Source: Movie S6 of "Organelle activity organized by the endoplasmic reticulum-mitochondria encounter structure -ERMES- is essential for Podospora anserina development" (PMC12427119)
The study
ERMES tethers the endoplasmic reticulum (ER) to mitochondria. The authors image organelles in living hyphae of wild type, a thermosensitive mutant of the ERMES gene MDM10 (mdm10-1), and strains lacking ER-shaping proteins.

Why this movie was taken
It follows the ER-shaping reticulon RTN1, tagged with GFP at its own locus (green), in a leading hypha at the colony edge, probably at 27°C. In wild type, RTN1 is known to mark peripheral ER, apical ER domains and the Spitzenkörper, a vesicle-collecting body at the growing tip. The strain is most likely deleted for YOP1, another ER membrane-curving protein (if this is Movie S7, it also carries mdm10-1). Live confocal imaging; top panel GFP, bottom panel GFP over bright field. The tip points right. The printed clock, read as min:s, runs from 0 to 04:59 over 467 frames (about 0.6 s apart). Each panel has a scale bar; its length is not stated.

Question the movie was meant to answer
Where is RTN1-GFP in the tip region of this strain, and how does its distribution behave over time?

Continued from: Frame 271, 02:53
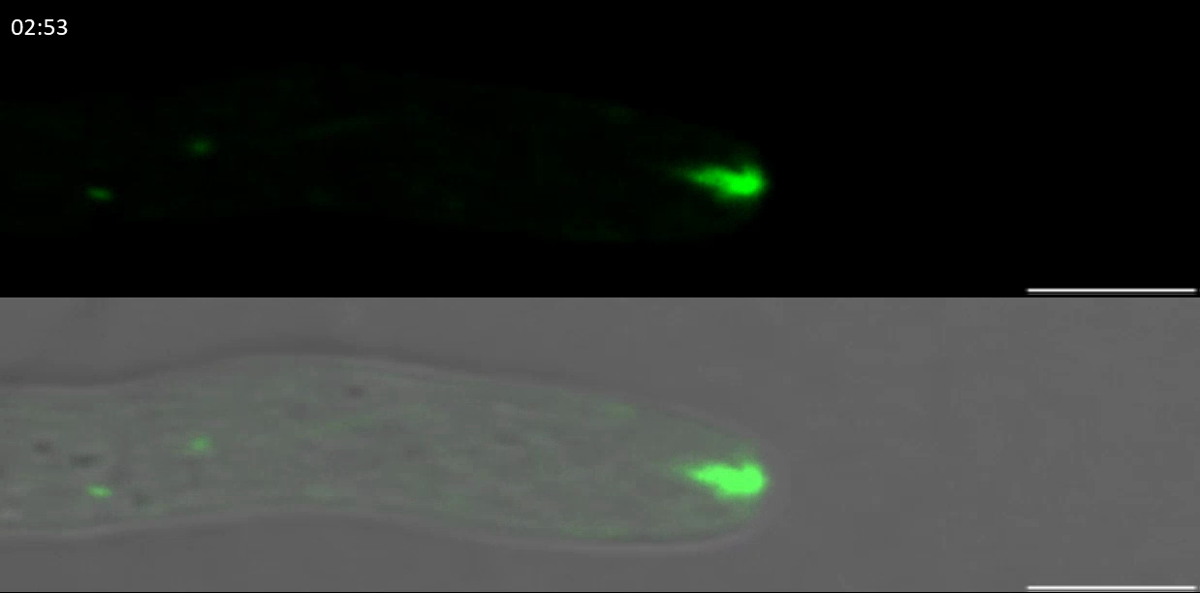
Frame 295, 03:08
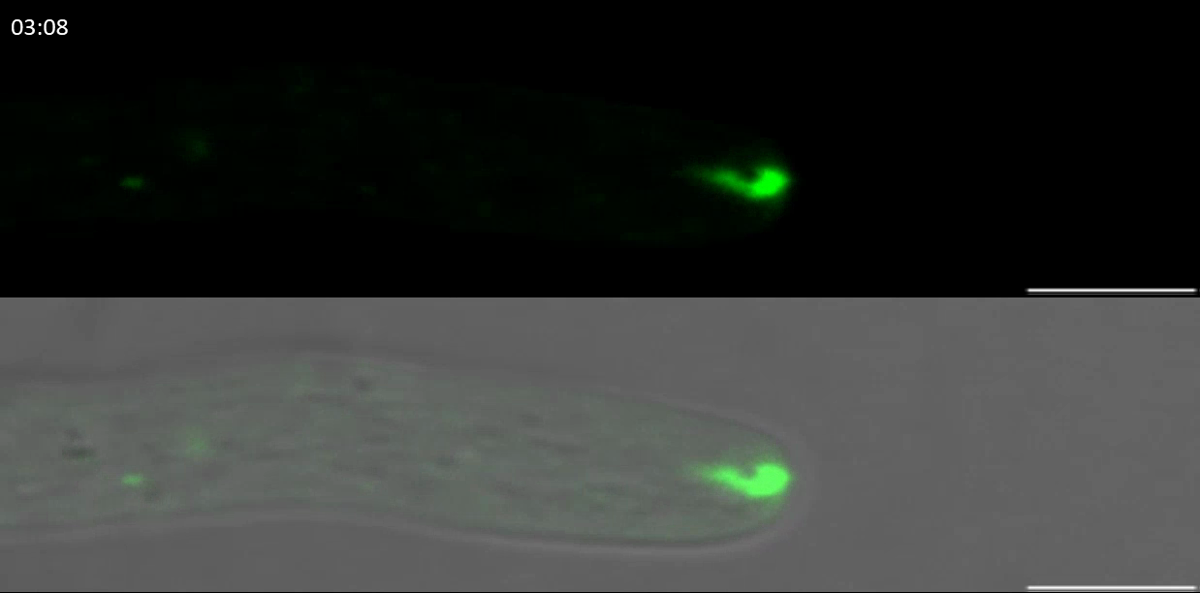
The Podospora hypha keeps extending, about a fifth of the scale bar in 15 s relative to its older wall, and its apical RTN1 pool sorts more clearly into a compact head and a narrow tail. The head advances with the apex while the tail's rear end follows less far, so the connection stretches. From about 03:01 a notch deepens behind the head, leaving a bent neck along one side. This again fits flexible apical ER trailing a Spitzenkörper-associated head, with the two still connected.

Farther back, both RTN1 bodies slip rearward between 02:55 and 02:58 and nearby dark granules shift the same way, while the apex keeps advancing. All then drift tipward overall. This second shared step strengthens the case for brief cytoplasmic flow or recoil of a linked network. Unequal distances still imply individual forces: after 03:06 the rearmost punctum jumps about a sixth of the scale bar, well beyond its neighbour, perhaps pulled by motors. That neighbour has become dim and diffuse, but bright-field edge contrast also changes, so RTN1 loss is not established.

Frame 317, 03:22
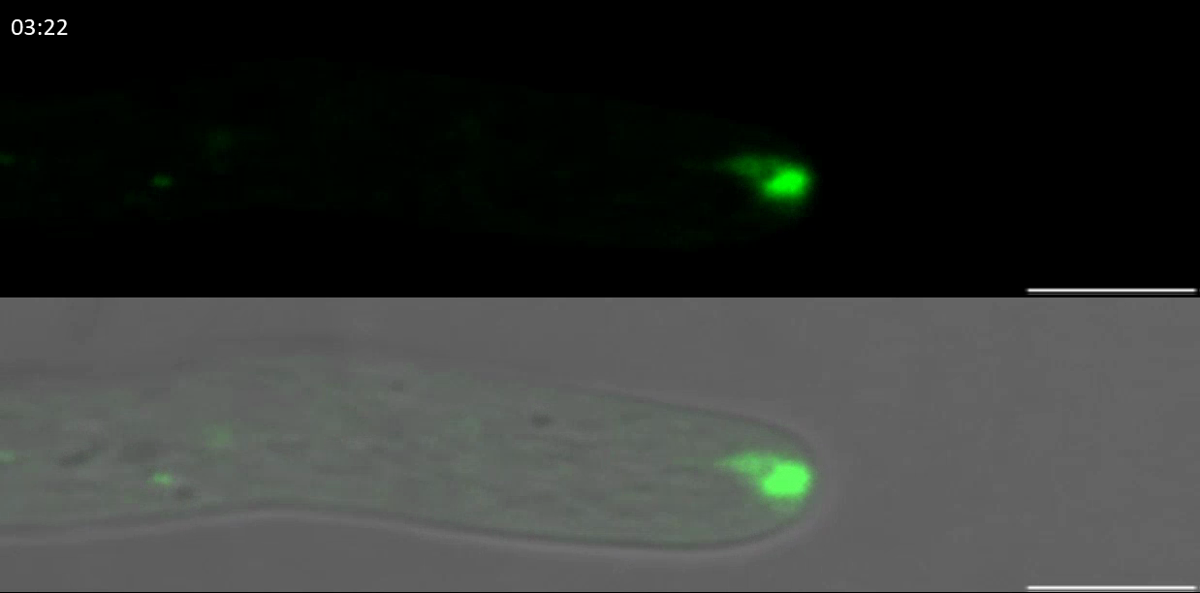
The Podospora hypha extends by about a sixth of the scale bar relative to its older wall, and its apical RTN1 pool changes from head-plus-bent-neck to a compact head with a broader, dimmer tail. The tail's rear draws tipward by about 03:13, so it no longer lags as it did before 03:08. The notch then fills, and by 03:18 the tail slants toward the opposite flank from the old neck. Slackening and swinging of flexible apical ER would explain this, with the Spitzenkörper-associated head staying put, though RTN1 may also shift in depth.

Farther back, the rear punctum and a dark granule nearer the tip both move forward until 03:15. The punctum slips back by 03:18, the granule only after 03:20. The diffuse RTN1 body drifts tipward, while rear granules make little net progress. Local flow may contribute, but the unequal movements again require individual forces, probably motors. Another RTN1 body enters from the older hypha at about 03:18.

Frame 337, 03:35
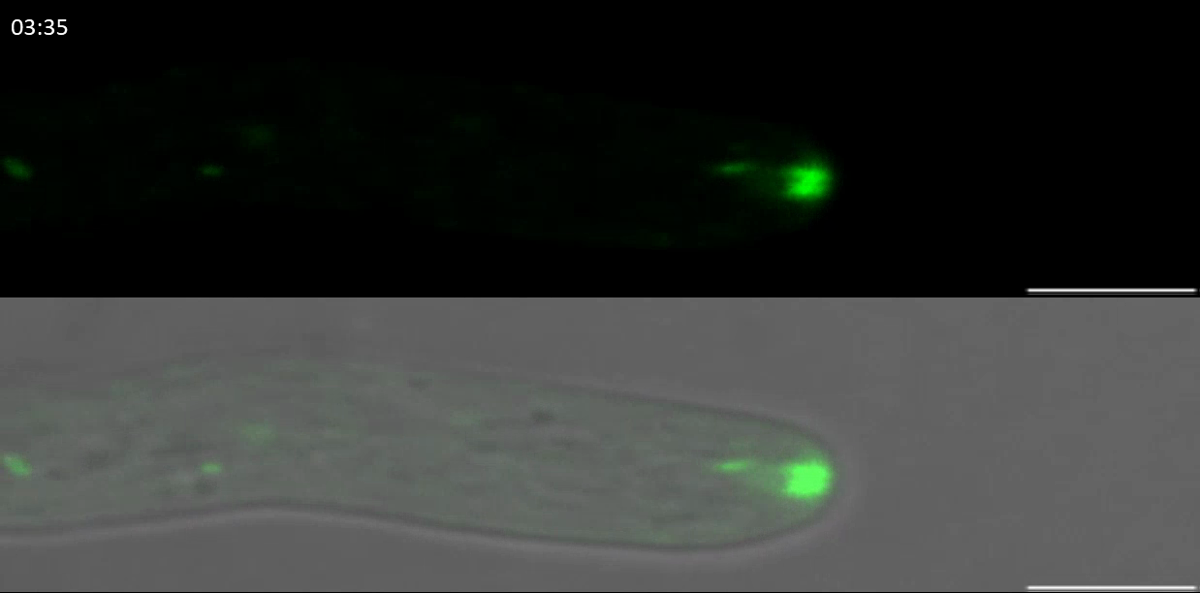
The Podospora apex pulls ahead of part of its own RTN1-rich membrane. As the hypha extends by about a sixth of the scale bar relative to its older wall, the broad tail narrows by 03:27. By 03:29 its rear is gathering into a separate clump that sharpens into a thin axial rod. This rod stays near the same flank while the head advances, so the gap widens, spanned by only a faint haze. It is the clearest support yet for my guess that lagging RTN1-rich membrane, probably apical ER, condenses into rods, though a connecting tubule could lie out of focus. The head remains intense but by 03:35 is notched at the rear, so apical RTN1 retention and growth do not depend on a visible tail.

Farther back, the rear punctum moves tipward by almost a third of the scale bar in bursts and pauses. The diffuse body also advances, mostly before 03:29, briefly sharpening and then fading. The dark granule nearest the tip edges forward, then slips back while the punctum continues, so any shared flow was brief and motors probably add the rest.

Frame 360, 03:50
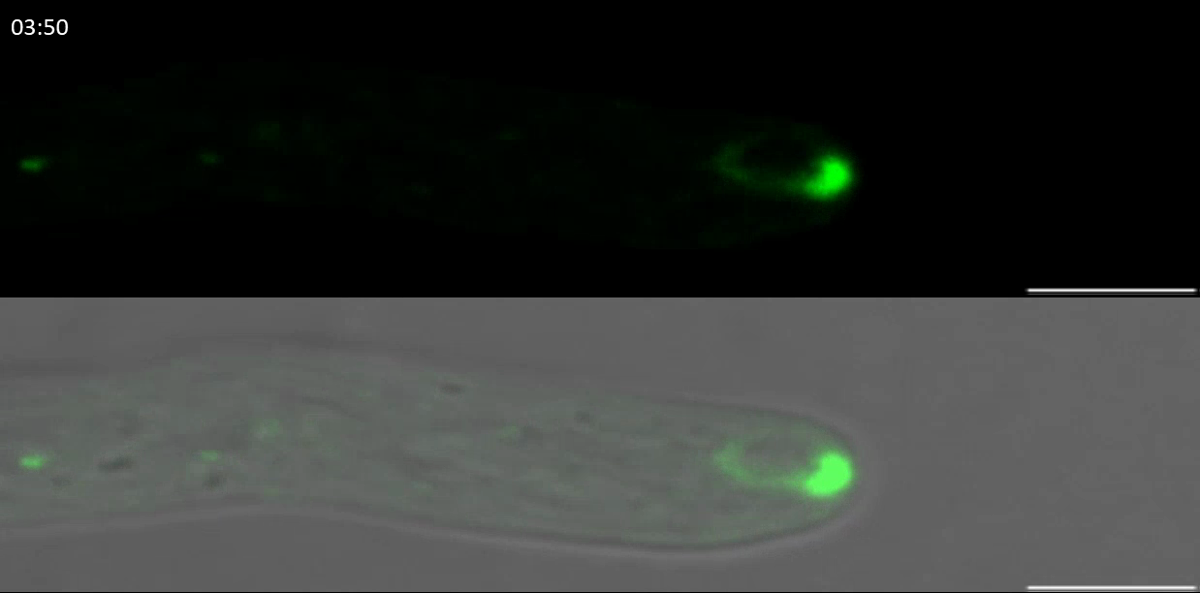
The hypha's apical ER probably reconnects with the rod it seemed to leave behind, then opens into a loop. By 03:40 RTN1 signal bridges the gap as a continuous tail, so the separation I described was brief, or the connecting tubule was merely out of focus. From 03:45 the tail bows toward one flank, and by 03:50 a fainter second arm closes most of a ring around an RTN1-poor centre. Reticulons elsewhere favour tubules and sheet edges, so this could be a tubular polygon, the rim of an ER sheet, or ER draped around an unlabelled organelle; a focus drift may help reveal it. The loop's rear stays near the same flank while the compact head advances with the apex, by nearly a fifth of the scale bar relative to the older wall, again suggesting that the membrane is stretched between them.

Farther back, dark granules along one flank move tipward by up to a quarter of the scale bar. The RTN1 punctum nearer the tip only shuttles while the one behind it creeps forward, so transport remains individual.

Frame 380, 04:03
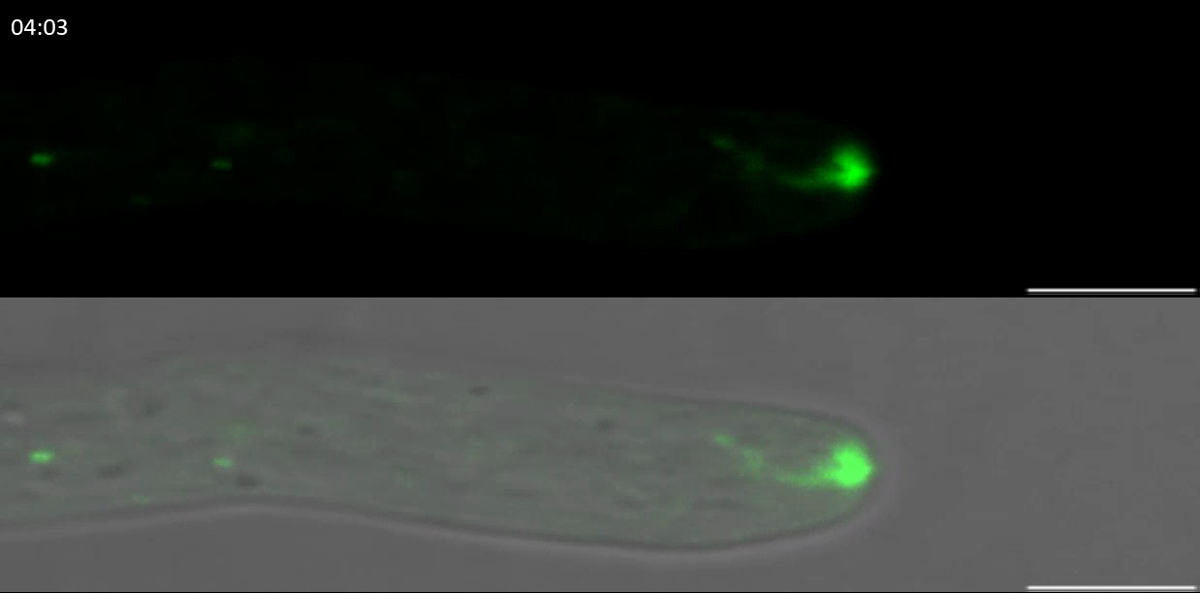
The apical ER loop is short-lived. By 03:52 one arm has opened, leaving an RTN1 strand that runs rearward from the head and slants across to the opposite flank. A stable rim around an organelle now seems less likely than a flexible tubule or sheet edge swinging across the cell, though one side may simply have left focus. From about 03:56 the strand's rear end shifts slightly tipward, suggesting pull or flow rather than firm anchorage, and by 04:03 RTN1 is unevenly beaded along it. The head, briefly hooked, becomes compact again and advances with the apex, which extends by about a sixth of the scale bar relative to the older wall.

Behind it, two dark granules near one flank drift steadily tipward at almost the tip's pace, as expected if cytoplasm flows forward to fill the new volume, so I may have credited motors too readily for slow drift there. Farther back, one granule slips rearward while the rear RTN1 punctum edges forward by 03:55, so individual forces still act.

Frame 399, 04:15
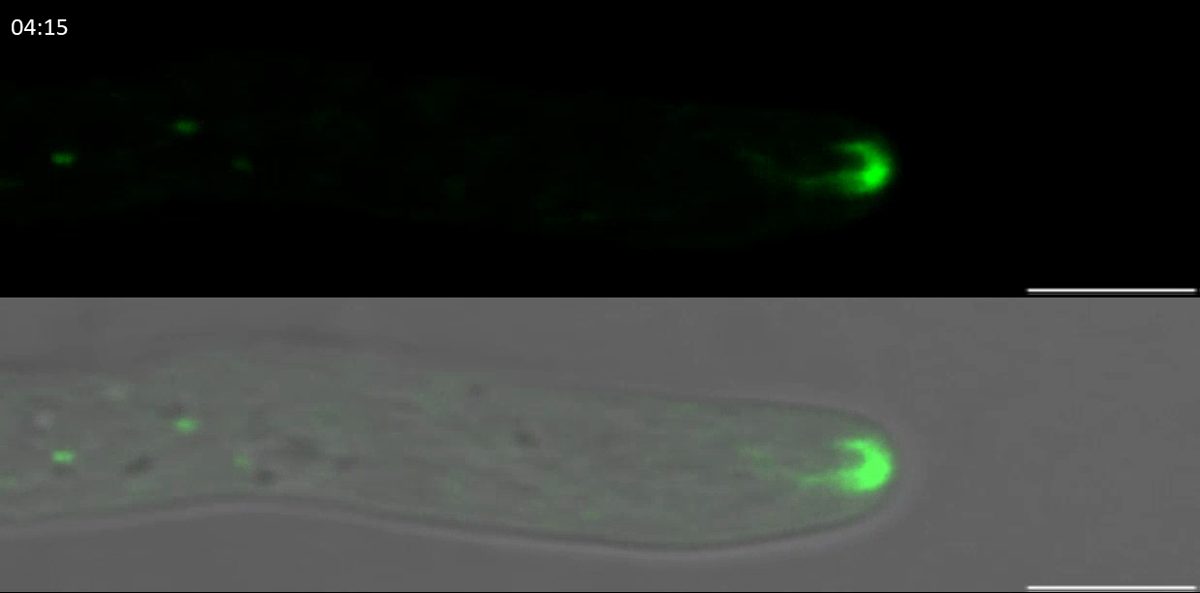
The Podospora hypha keeps RTN1 at its apex, but the compact head hollows out as the tip extends by about a sixth of the scale bar relative to its older wall. A notch opens behind it by 04:07, and by 04:11 the pool is a crescent with two rearward arms. RTN1-rich membrane may be spreading around an unlabelled core, perhaps vesicles or an organelle, so the head may not be a solid Spitzenkörper-associated spot as I assumed. In wild-type Podospora, RTN1 instead forms a discrete punctum inside the ring of Spitzenkörper dye [PMC8546617]. The slanting strand briefly looks loop-like at 04:09, then shortens and fades, through retraction, dispersal or a slight focus shift.

Farther back, a diffuse RTN1 body sharpens, then from 04:07 runs rearward by about half a scale bar, fastest between 04:09 and 04:11, while its neighbour moves tipward. A dark granule I had linked to forward flow also retreats by almost half a scale bar, mostly after 04:11, while another beside the flank barely moves. These opposing runs strongly favour motor-driven transport over local flow as the main cause.

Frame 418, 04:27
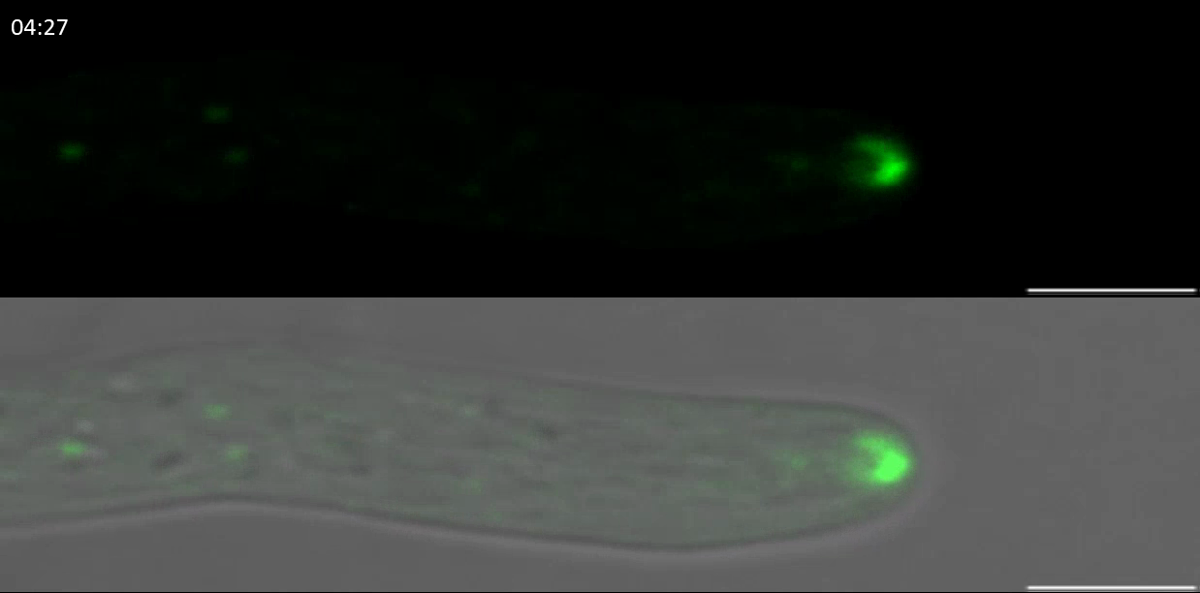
The hypha's apical RTN1 pool shortens and partly closes its hollow as the tip extends steadily, by about a seventh of the scale bar relative to its older wall. The long rearward arm is already much reduced by 04:17. The crescent stays open to about 04:23, and by 04:27 the brightest RTN1 lies at the very front with a diffuse fan behind. Apical ER may be retracting and folding around its core, so the hollow is probably another passing arrangement. A dim RTN1 patch remains behind the pool; from about 04:19 it drifts tipward rather than staying level with the flank, so this remnant is not firmly anchored.

Farther back, one RTN1 body makes most of a run of nearly a fifth of the scale bar between 04:17 and 04:19, then stalls and dims. Its lower neighbour moves forward slightly, then back, while a nearby dark granule creeps tipward by about a sixth of the scale bar. The sudden run suggests motor transport, whereas the granule's slow drift could be forward flow.

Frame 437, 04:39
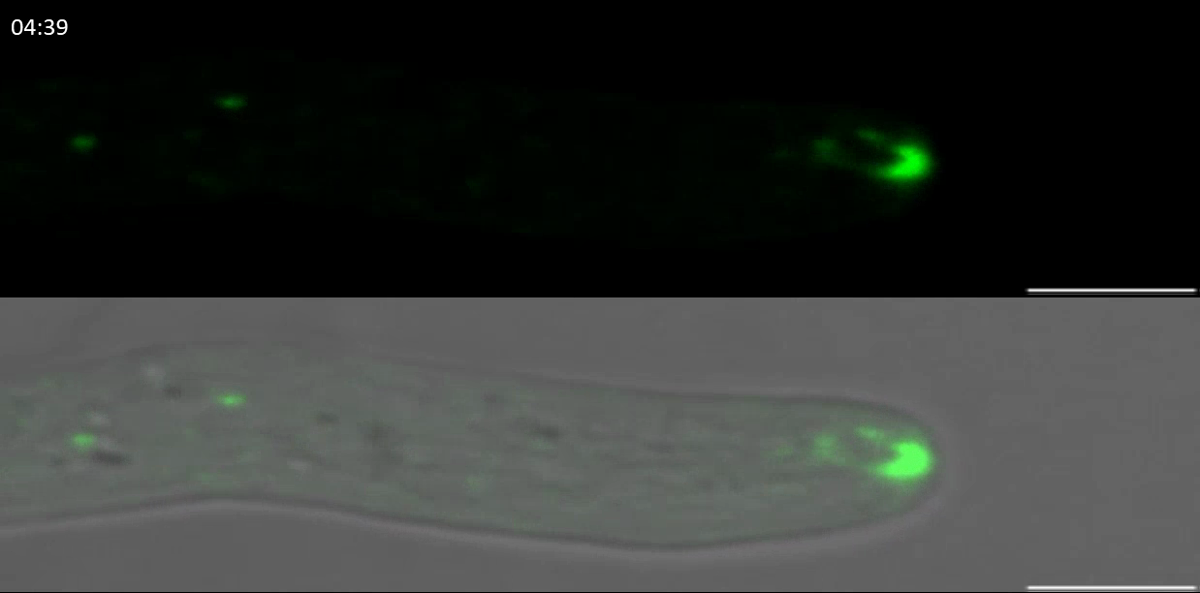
The apical RTN1 membrane reopens around an unlabelled core as the Podospora tip extends by about a sixth of the scale bar relative to its older wall. The hollow returns by 04:29, so I was too quick to call it a passing arrangement: the core may persist while membrane folds around it, or the pool may rotate in depth. One arm stretches rearward and by 04:36 is nearly separated from the head as a short rod. The opposite arm then lengthens, and by 04:39 it nearly reaches a clump that became distinct around 04:38, so the membrane outlines an incomplete loop. Flexible apical ER trailing a Spitzenkörper-associated front would explain this; RTN1 stays strongest at the apex throughout.

Farther back, two RTN1 bodies move tipward together by about a ninth of the scale bar until 04:36, then slip back slightly. A dark granule meanwhile runs rearward by over a third, mostly before 04:33. Flow or shared ER tension could link the bodies, but the granule probably needs a motor. A third RTN1 body fades in place, through dispersal or loss of focus.

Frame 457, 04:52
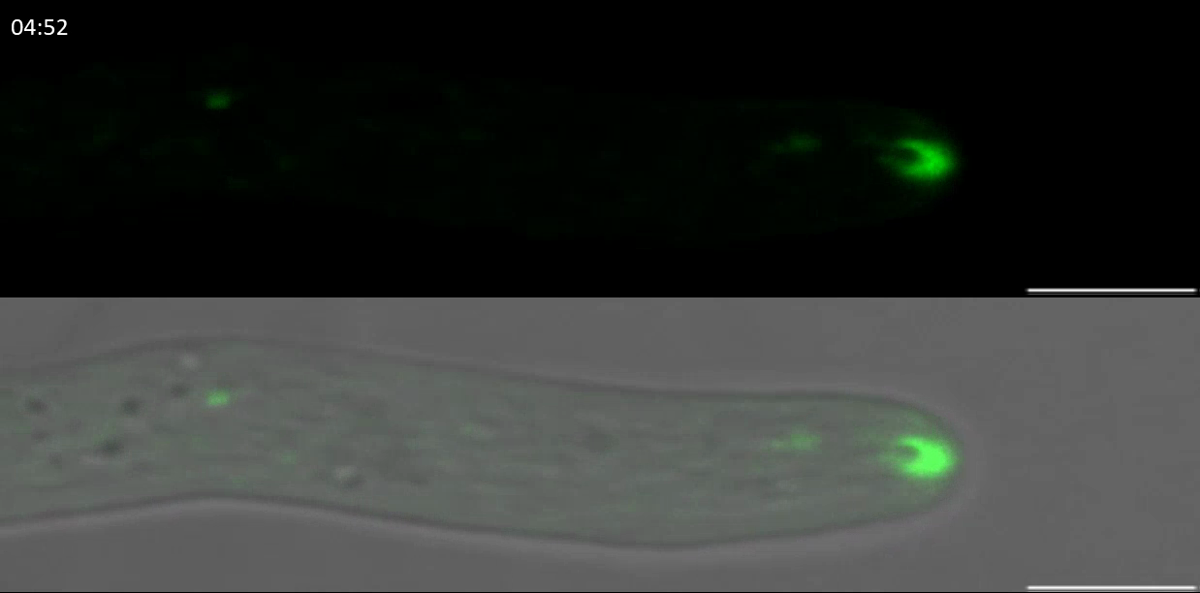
The Podospora tip keeps its RTN1 pool wrapped around an unlabelled core and extends by just over a sixth of the scale bar relative to its older wall. By 04:44 the long arms have shortened: the separate rod is no longer distinct and probably joined the crescent, while the arm reaching toward the rear clump has drawn back. The hollow stays visible to 04:52, which supports a lasting core with flexible apical ER folding around it, though GFP cannot say whether that core is Spitzenkörper vesicles. A faint thread, probably an ER tubule, links the crescent to the clump at 04:46 and 04:48, then fades. The clump then dims and slips rearward by about a tenth of the scale bar, as if released from tipward pull.

Farther back, one RTN1 body also steps slightly rearward, mainly between 04:48 and 04:50, while a nearby pale granule continues tipward, again favouring individual forces over uniform flow. The rear punctum creeps forward, then fades by 04:48; bright-field edges sharpen meanwhile, so a focus shift may explain its loss.

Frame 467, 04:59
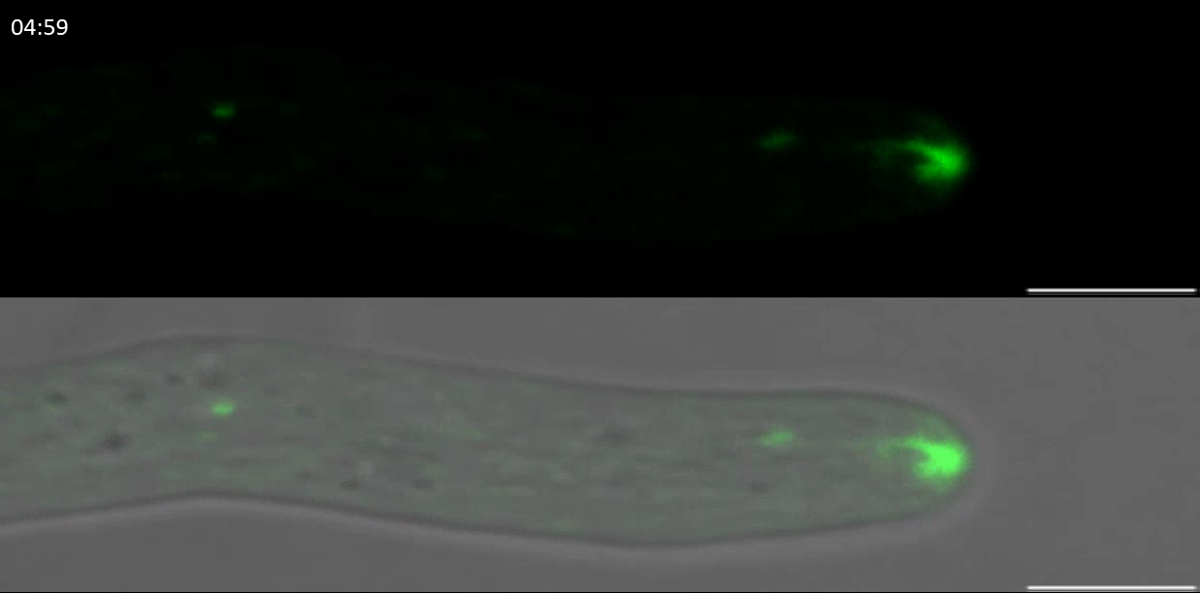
The Podospora tip ends the movie still growing with its RTN1 pool at the apex, having extended by about a tenth of the scale bar in 7 s relative to its older wall. The crescent's hollow narrows to a rear cleft by 04:59, as one arm extends into a faint rearward streak and the other shortens. My case for a lasting core is therefore weaker: flexible apical ER folding and unfolding, or rotating in depth, could open and close the hollow by itself.

The rear clump tightens into a short rod while slipping gradually rearward by about an eighth of the scale bar, faster than the slow slide of the whole cell. This again fits lagging membrane condensing once less strongly pulled. Farther back, the RTN1 body only jitters tipward.

Over five minutes, RTN1 stays concentrated at the tip although its membrane is constantly remodelled, while peripheral ER remains faint. If YOP1 is absent, it is not needed for apical retention. The changeable mass differs from the discrete punctum and apical patches described for wild type [PMC8546617], but with the strain unconfirmed the cause stays open.

